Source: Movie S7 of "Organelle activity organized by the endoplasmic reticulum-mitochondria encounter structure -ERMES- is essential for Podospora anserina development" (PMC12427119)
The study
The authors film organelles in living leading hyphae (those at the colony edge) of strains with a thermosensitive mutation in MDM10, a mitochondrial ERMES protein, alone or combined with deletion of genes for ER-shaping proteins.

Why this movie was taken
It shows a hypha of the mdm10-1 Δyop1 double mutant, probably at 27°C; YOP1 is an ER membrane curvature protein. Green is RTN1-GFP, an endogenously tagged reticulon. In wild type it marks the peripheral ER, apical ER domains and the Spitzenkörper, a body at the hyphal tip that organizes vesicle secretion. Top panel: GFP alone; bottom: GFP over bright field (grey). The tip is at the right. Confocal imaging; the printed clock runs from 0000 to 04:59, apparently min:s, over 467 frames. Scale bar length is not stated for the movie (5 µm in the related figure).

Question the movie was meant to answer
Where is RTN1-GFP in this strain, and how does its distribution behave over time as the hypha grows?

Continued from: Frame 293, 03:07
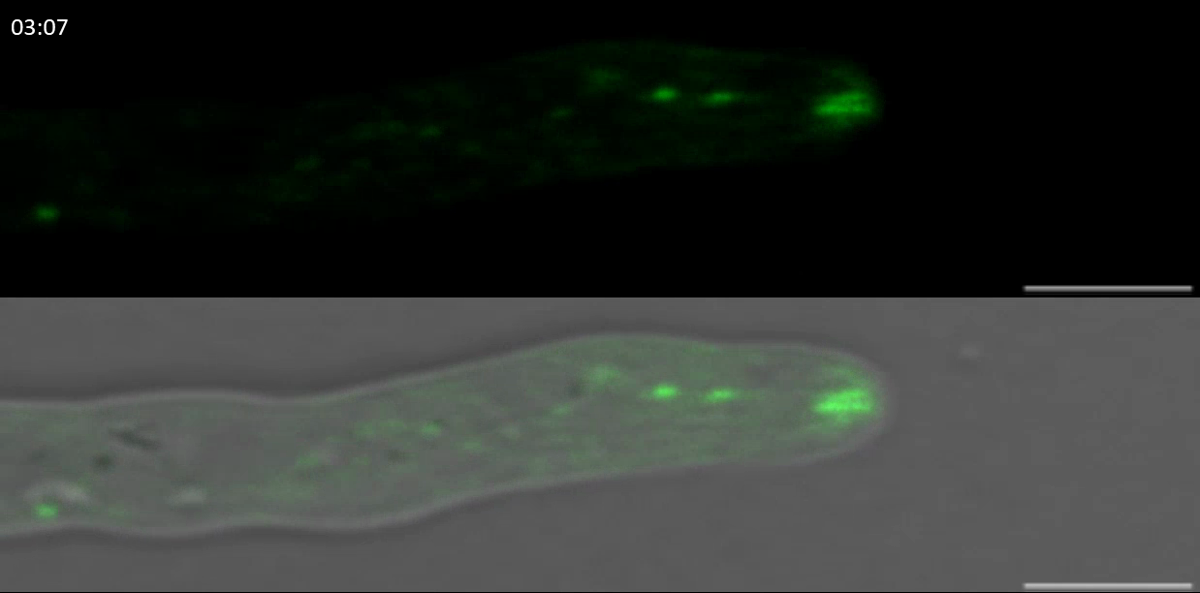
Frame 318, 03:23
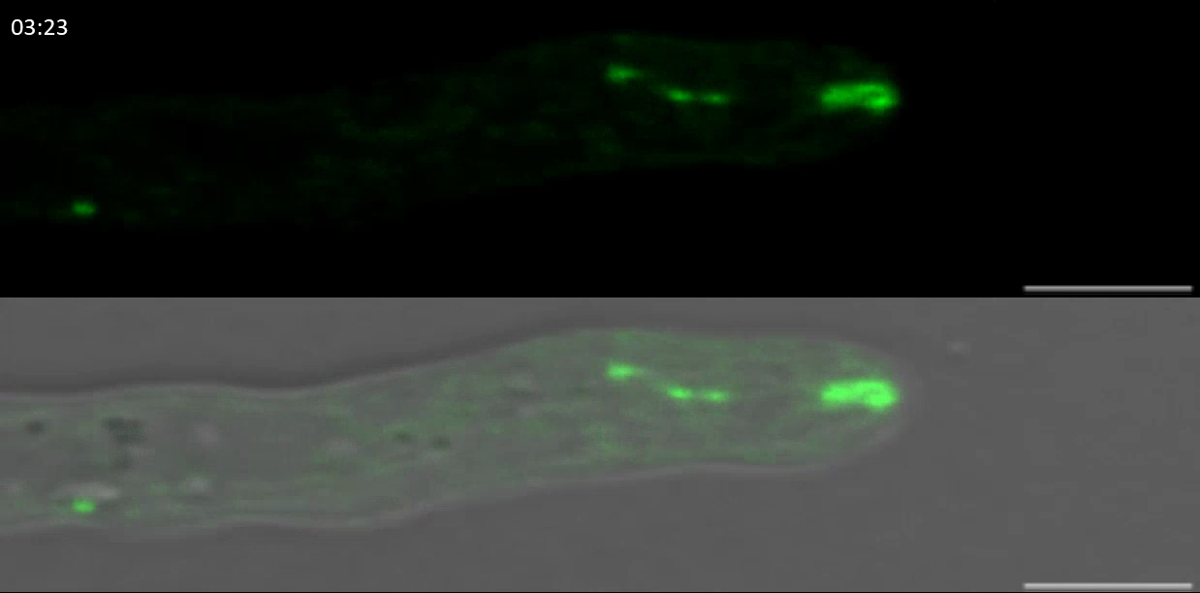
The subapical RTN1 bodies now look like swellings on one continuous ER strand rather than isolated clusters. The rod advances about 0.8 µm and the cluster ahead only about 0.3 µm (bar taken as 5 µm, drift removed), so they draw within about 1 µm and appear linked by 03:20. At 03:23 a thin, kinked strand also joins the rod to a third focus, where only a diffuse patch lay before. RTN1 signal dims until 03:18, then sharpens as wall contrast changes, so this focus probably came into the focal plane rather than assembled anew. The links weaken my earlier view that these bodies are separate; slack in a shared tubule could still let them move unequally.

Secretion keeps the tip advancing at about 0.95 µm in 16 s. The cap's close bars converge into a tailed wedge, then reshape into an elongated hairpin, its front gaining more than its rear. The far-back focus gains about 1.5 µm, outpacing the tip, consistent with transport or cytoplasmic flow.

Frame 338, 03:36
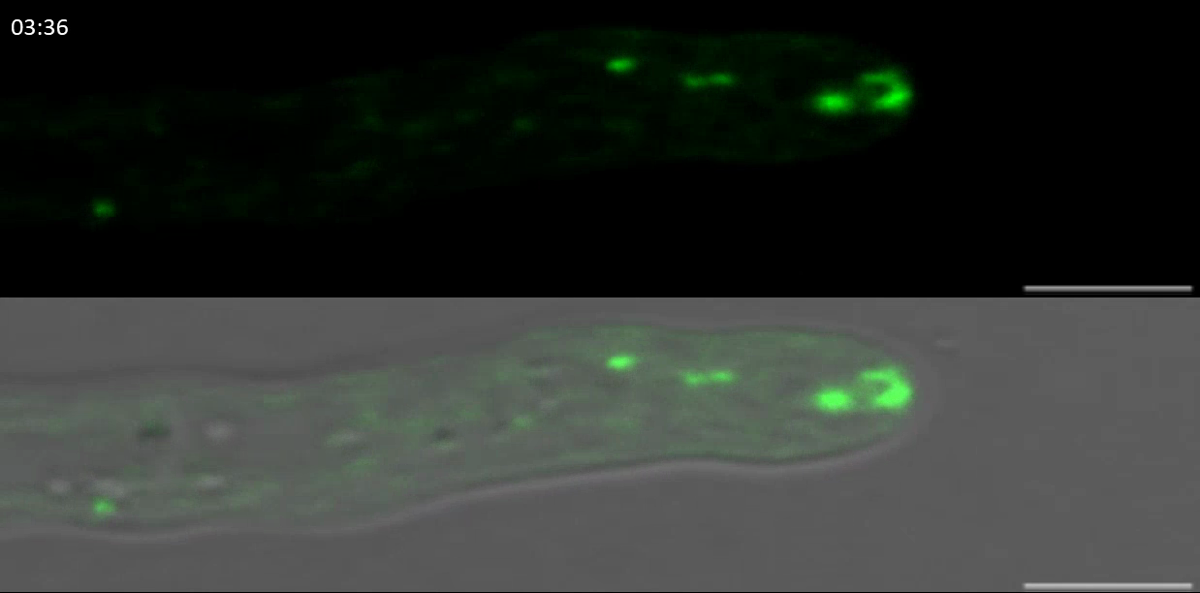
The apical RTN1 membrane is dividing again into a part that travels with the growth site and a part that lags. The hairpin narrows at a waist by 03:25–03:28. Its rear then rounds into a compact body while its front opens into a rearward-facing cup around a dim core, probably beside or around the Spitzenkörper. By 03:31 only a dim gap lies between them, though a fine tubule may remain. Both parts stay bright, so defocus alone is unlikely to explain the constriction. The cup's front gains about 0.8 µm in 13 s (bar taken as 5 µm, drift removed), so growth is steady, whereas the rear of the new body gains barely 0.15 µm.

The rod and the cluster ahead now move together as one beaded bar, gaining about 0.6 µm, which supports their linkage. The strand to the third focus is lost by 03:25 and that focus gains only 0.3 µm, so this link was weak, brief or left focus. Farther back, the isolated RTN1 focus advances about 1 µm, again slightly faster than the tip.

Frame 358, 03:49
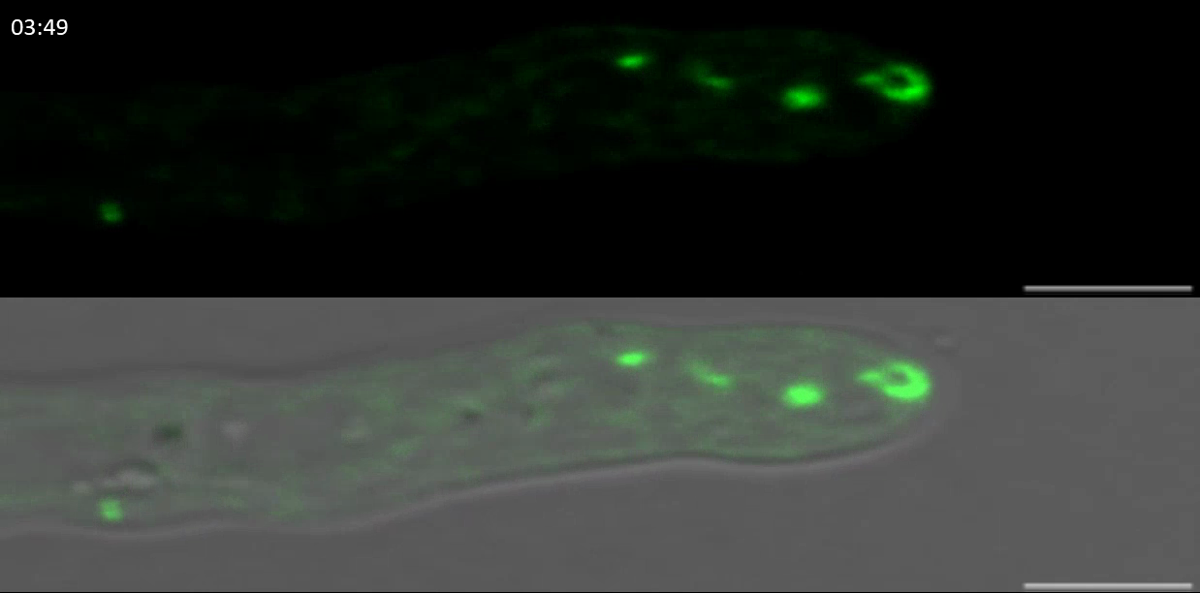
The lagging part of the apical ER is now pulled backward, not just left behind. An RTN1 strand along one flank of the cap bridges it to the rear body, clearest at 03:38–03:40, so the two were not fully parted at 03:36. The body slips back about 0.5 µm by 03:43 while this strand is still present, and the strand thins as it lengthens and is lost by about 03:44. Recoil after breakage therefore cannot explain the first step; a pull from behind, by a tubule or a motor, stretching the strand fits better. The body rounds up, pauses, and retreats further after 03:47, about 0.9 µm in all (bar taken as 5 µm), so the pull continues or recurs once the visible link has gone.

The front domain closes from a cup into a tailed ring around a dim core by 03:44. This ring form therefore recurs, though what lies in the core is unknown. The tip gains about 0.55 µm in 13 s, perhaps slightly slower than before.

The beaded bar tilts and dims with little net advance. The other foci gain only about 0.3 µm, mostly after 03:44, so subapical movement is intermittent.

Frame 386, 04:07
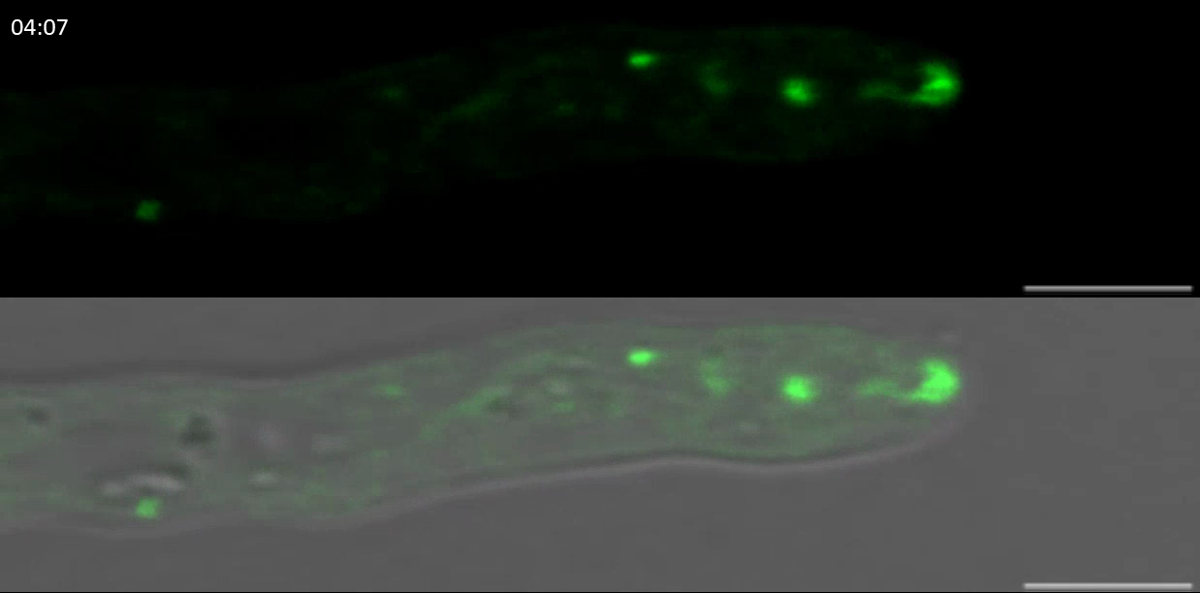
The apical ER starts another drawing-out cycle as the tip grows on. The RTN1 ring opens at its rear by 03:52, becomes a V by 03:55 and collapses into a wedge by 03:58, losing its dim core. One limb then stretches into a strand ending in a diffuse patch by 04:04. The cap's front gains about 0.9 µm in 18 s (bar taken as 5 µm) while the strand's rear end gains almost nothing, as expected if the membrane is held both at the secretion site and behind it. The patch may seed another lagging body, but it has not separated.

The previous lagging body stops retreating and becomes rounder, so whatever pulled it backward was brief. The beaded bar blurs into a faint patch, by dispersal or leaving focus.

The far-back focus jumps about 0.8 µm between 03:55 and 03:58, while a nearby dark granule advances gradually. This stepwise movement favours motor transport or a tubule pull over the bulk flow I suggested earlier.

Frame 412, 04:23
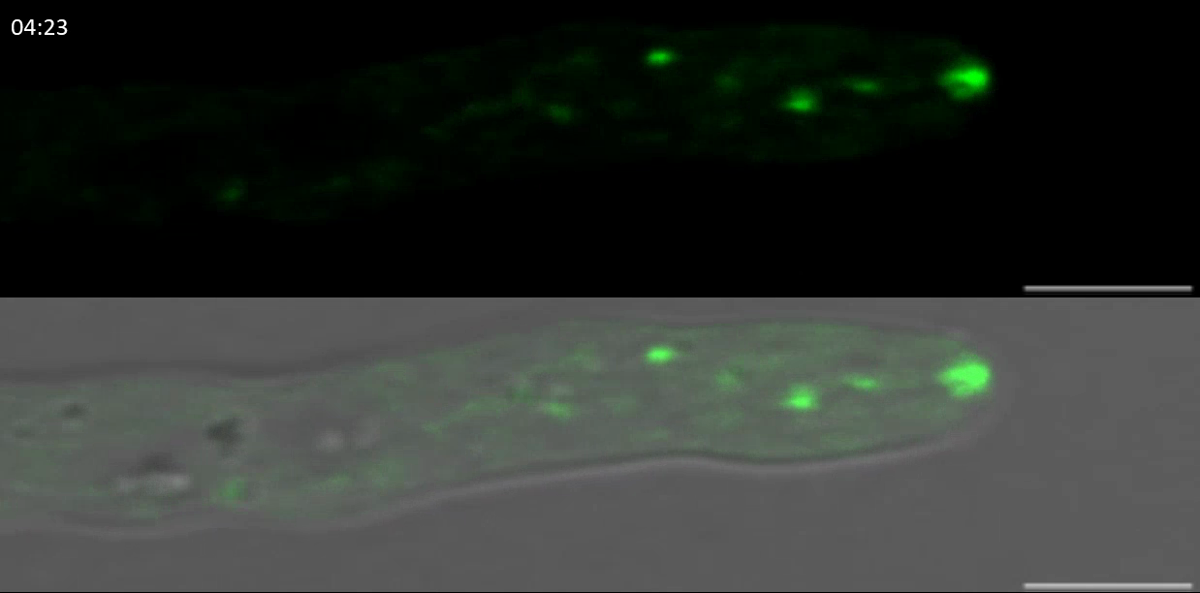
The apical ER completes another drawing-out cycle, leaving a new RTN1 body behind. The strand from the cap thins at 04:09 and is no longer visible by 04:13. Its diffuse end patch then condenses into a small elongated body by 04:18. This body slips back slightly relative to the wall while the cap's front gains about 0.95 µm in 16 s (bar taken as 5 µm), so growth is steady and the gap widens to nearly 2 µm. The lagging body formed earlier hardly advances, and the cap collapses into a compact wedge, leaving its most intense RTN1 at the growth site.

Farther back, RTN1 bodies make fast directed runs. The far-back focus gains about 1 µm by 04:13, returns by 04:21, then runs about 2.4 µm tipward in 2 s, dimming as it goes. It is seen at intermediate positions, so this is one body moving at about 1.2 µm/s. A fainter focus nearer the tip, along the opposite flank, also runs tipward just before, covering nearly 5 µm between about 04:19 and 04:22, close to 2 µm/s. Neighbouring bodies and a dark granule do not share these movements, a strong case against bulk flow and for motor transport, probably on microtubules, though no track is labelled.

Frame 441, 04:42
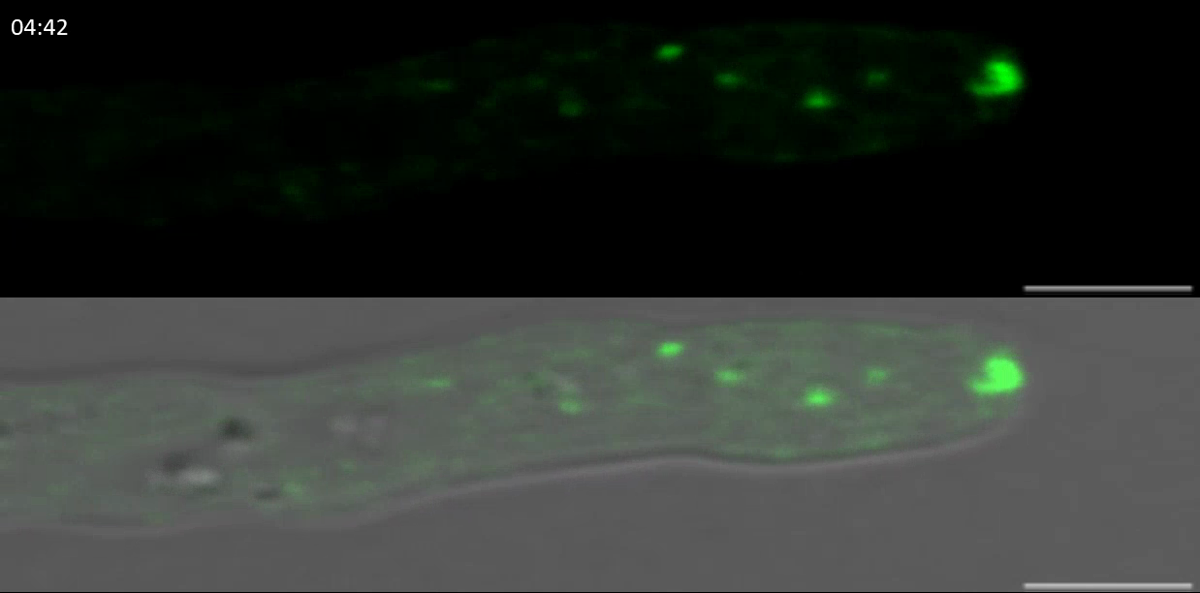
The apical ER reopens around the growth site, and this time no new body is left behind. The RTN1 cap stays a filled wedge until about 04:30, rounds up by 04:33, then develops a rearward notch. By 04:42 it is a C-shaped cup with one longer arm around a dim core. This return to cup form, seen several times now, fits RTN1 membrane repeatedly rearranging around the Spitzenkörper region, though rotation of a hollow cup through the focal plane remains possible. Secretion continues steadily: the cap's front gains about 1 µm in 19 s (bar taken as 5 µm).

The two lagging bodies creep forward about 0.4–0.5 µm, close to the pale vacuole-like bodies and dark granule, so slow cytoplasmic flow may carry them together at under half the tip's speed. The newest body dims and rounds. The faint patch left by the beaded bar sharpens into a focus almost in place, so the bar had probably left focus rather than dispersed. The far-back focus fades by 04:30, and its run cannot be followed further.

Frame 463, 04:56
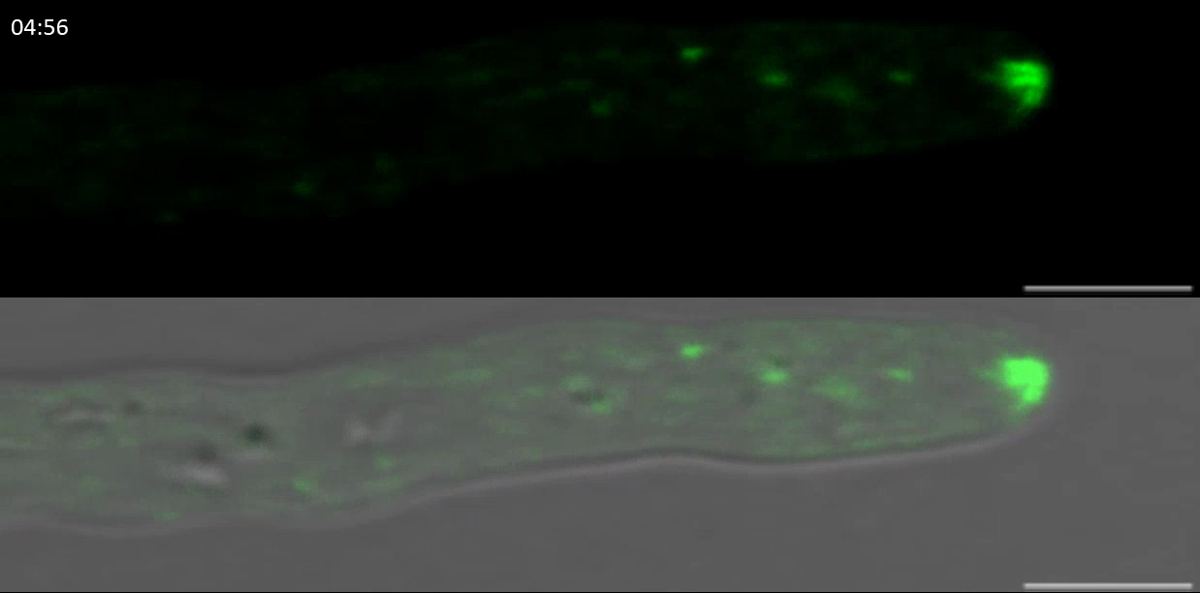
Apical secretion carries on to the end of the movie, and the RTN1 membrane at the growth site rearranges without shedding a new body. The cap's front gains about 0.8 µm in 14 s (bar taken as 5 µm). Its cup fills in by 04:49 and then frays into a fan, with short rearward prongs and one limb spreading along the apical membrane toward the hyphal axis, perhaps ER tubules fanning out around the Spitzenkörper.

The subapical bodies now nearly match the tip, most gaining about 0.7 µm, so the slow drift I described was temporary. The focus left from the beaded bar gains about 1.4 µm, nearly half of it between 04:45 and 04:49, whereas pale vacuole-like bodies gain less. Intermittent transport or tubule pulling therefore probably adds to cytoplasmic flow. The older lagging body spreads into a diffuse patch, by dispersal or defocus.

Across the movie, RTN1 stays at the growing apex while its membrane there is repeatedly remodelled. Whether this differs from wild type needs a control.

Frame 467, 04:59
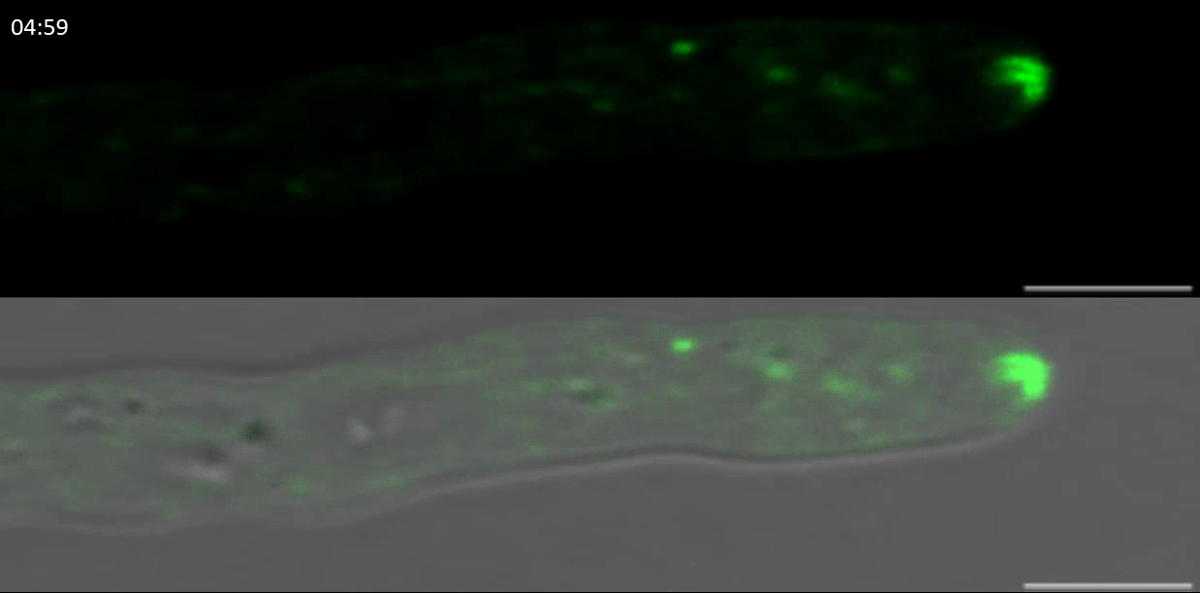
The apical RTN1 membrane is still remodelling as the movie ends. The fan at the growth site resolves within 3 s into a hooked cap, with rearward prongs on one side and a limb curving along the apical membrane, so the dim notch behind it is opening again. Growth expected over 3 s, about 0.15 µm, is too small to separate from field drift.

The brightest subapical focus slips back about 0.25 µm (bar taken as 5 µm), mostly in one step after 04:57, while the focus ahead of it edges forward. Such opposite movement of near neighbours fits separate tubule or motor pulls better than bulk flow. The foremost focus dims, by defocus or by losing RTN1.

Over five minutes, this probable mdm10-1 Δyop1 hypha kept growing with RTN1 concentrated at its apex, so sustained growth does not require a fixed cap shape. Its subapical RTN1 bodies lagged, crept or jumped, and probably belong to a shifting ER network.

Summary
A leading hypha grows by vesicle secretion at its apex, normally organized by the Spitzenkörper, while ER extends close behind. This hypha kept growing for five minutes, gaining about 16 µm (roughly 3.2 µm/min, if the bar is 5 µm and after drift correction). RTN1 membrane stayed concentrated beneath the growing wall, at first off-axis (0000) and by 02:39 centred under a more symmetric dome.

The apical RTN1 membrane changed shape every few tens of seconds: crescent (01:17), cup (01:37), ring (02:31–02:43), forked wedge (02:51), ring again (03:44), drawn-out strand (04:07), fan and hooked cap (04:56–04:59). It repeatedly stretched backward, and its rear part lagged as a compact body, notably around 02:16, 03:36–03:44 and 04:13–04:18. Membrane held both at the secretion site and farther back would behave this way. Subapical bodies stalled, crept, jumped or reversed, and a few ran at 1–2 µm/s, rearward at 01:57 and tipward at 04:19–04:23. Some were briefly linked by strands, suggesting a shifting ER network. Some apparent losses were changes of focus.

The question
The movie answers this partly. RTN1-GFP forms a cap at the growing apex throughout, is weaker at the cortex and in a fine subapical meshwork, and is bright in a few subapical bodies (0000, 01:37, 02:51, 04:07, 04:59). The cap is usually the largest RTN1 structure, but not always the brightest: a subapical focus outshines it around 00:23–00:38, when the cap is blurred, and the rod matches or exceeds it around 01:53. The cap advances with the tip and is continually remodelled; the bodies usually lag, although they nearly keep pace at times (03:07, 04:56). Apical RTN1 localization and growth thus persist in this probable double mutant. Without a second marker, Spitzenkörper cannot be separated from apical ER.

The paper's companion movies help, although their strains too are known only by inference. Two show a compact apical spot with broad RTN1 patches behind it. A third shows an enlarged cap with tails and cups like those here. This fits earlier work in which YOP1 was required for the apical ER patches [PMC8546617], and the third movie may be the Δyop1 single mutant; if so, the cap's form would owe more to YOP1 loss than to mdm10-1. With strains and temperature unconfirmed and one hypha per movie, neither mutation can be assigned a change.

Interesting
1. Cups and rings around an RTN1-poor core recur (01:37, 02:31–02:43, 03:44, 04:42). ER may wrap part of the Spitzenkörper region, but in wild type RTN1 is a spot in the Spitzenkörper core, inside an FM4-64-stained ring [PMC8546617], so these cups would be a different arrangement. Confidence is moderate for the recurring shape, low for its meaning, since a cup rotating through the section could mimic it. Fast volume imaging with FM4-64 would test this.

2. Apical ER repeatedly draws out and leaves lagging bodies while growth stays steady. This could regulate how much ER remains at the tip. I am fairly sure of the drawing out, less sure of complete separation. At 03:40–03:43 one body moves back while its strand is still thinning, so a pull from behind probably contributes. Photobleaching one body, with a luminal ER marker, would show whether membrane continuity persists; confirmed wild type and Δyop1 would show whether the cycle is normal.

3. RTN1 bodies move independently and in both directions. One retreats about 0.9 µm (03:38–03:49). Others make fast runs: about 3 µm rearward in 2 s (01:57), then 2.4 µm and nearly 5 µm tipward (04:19–04:23). These speeds resemble microtubule-driven peroxisome runs in Aspergillus, about 1.7 µm/s [PMC9882315], so motor transport is likely for the runs, with fairly high confidence; slow creeping could still be flow or tubule pulling. Microtubule or actin drugs, and a microtubule marker, would distinguish tracks from tethers.

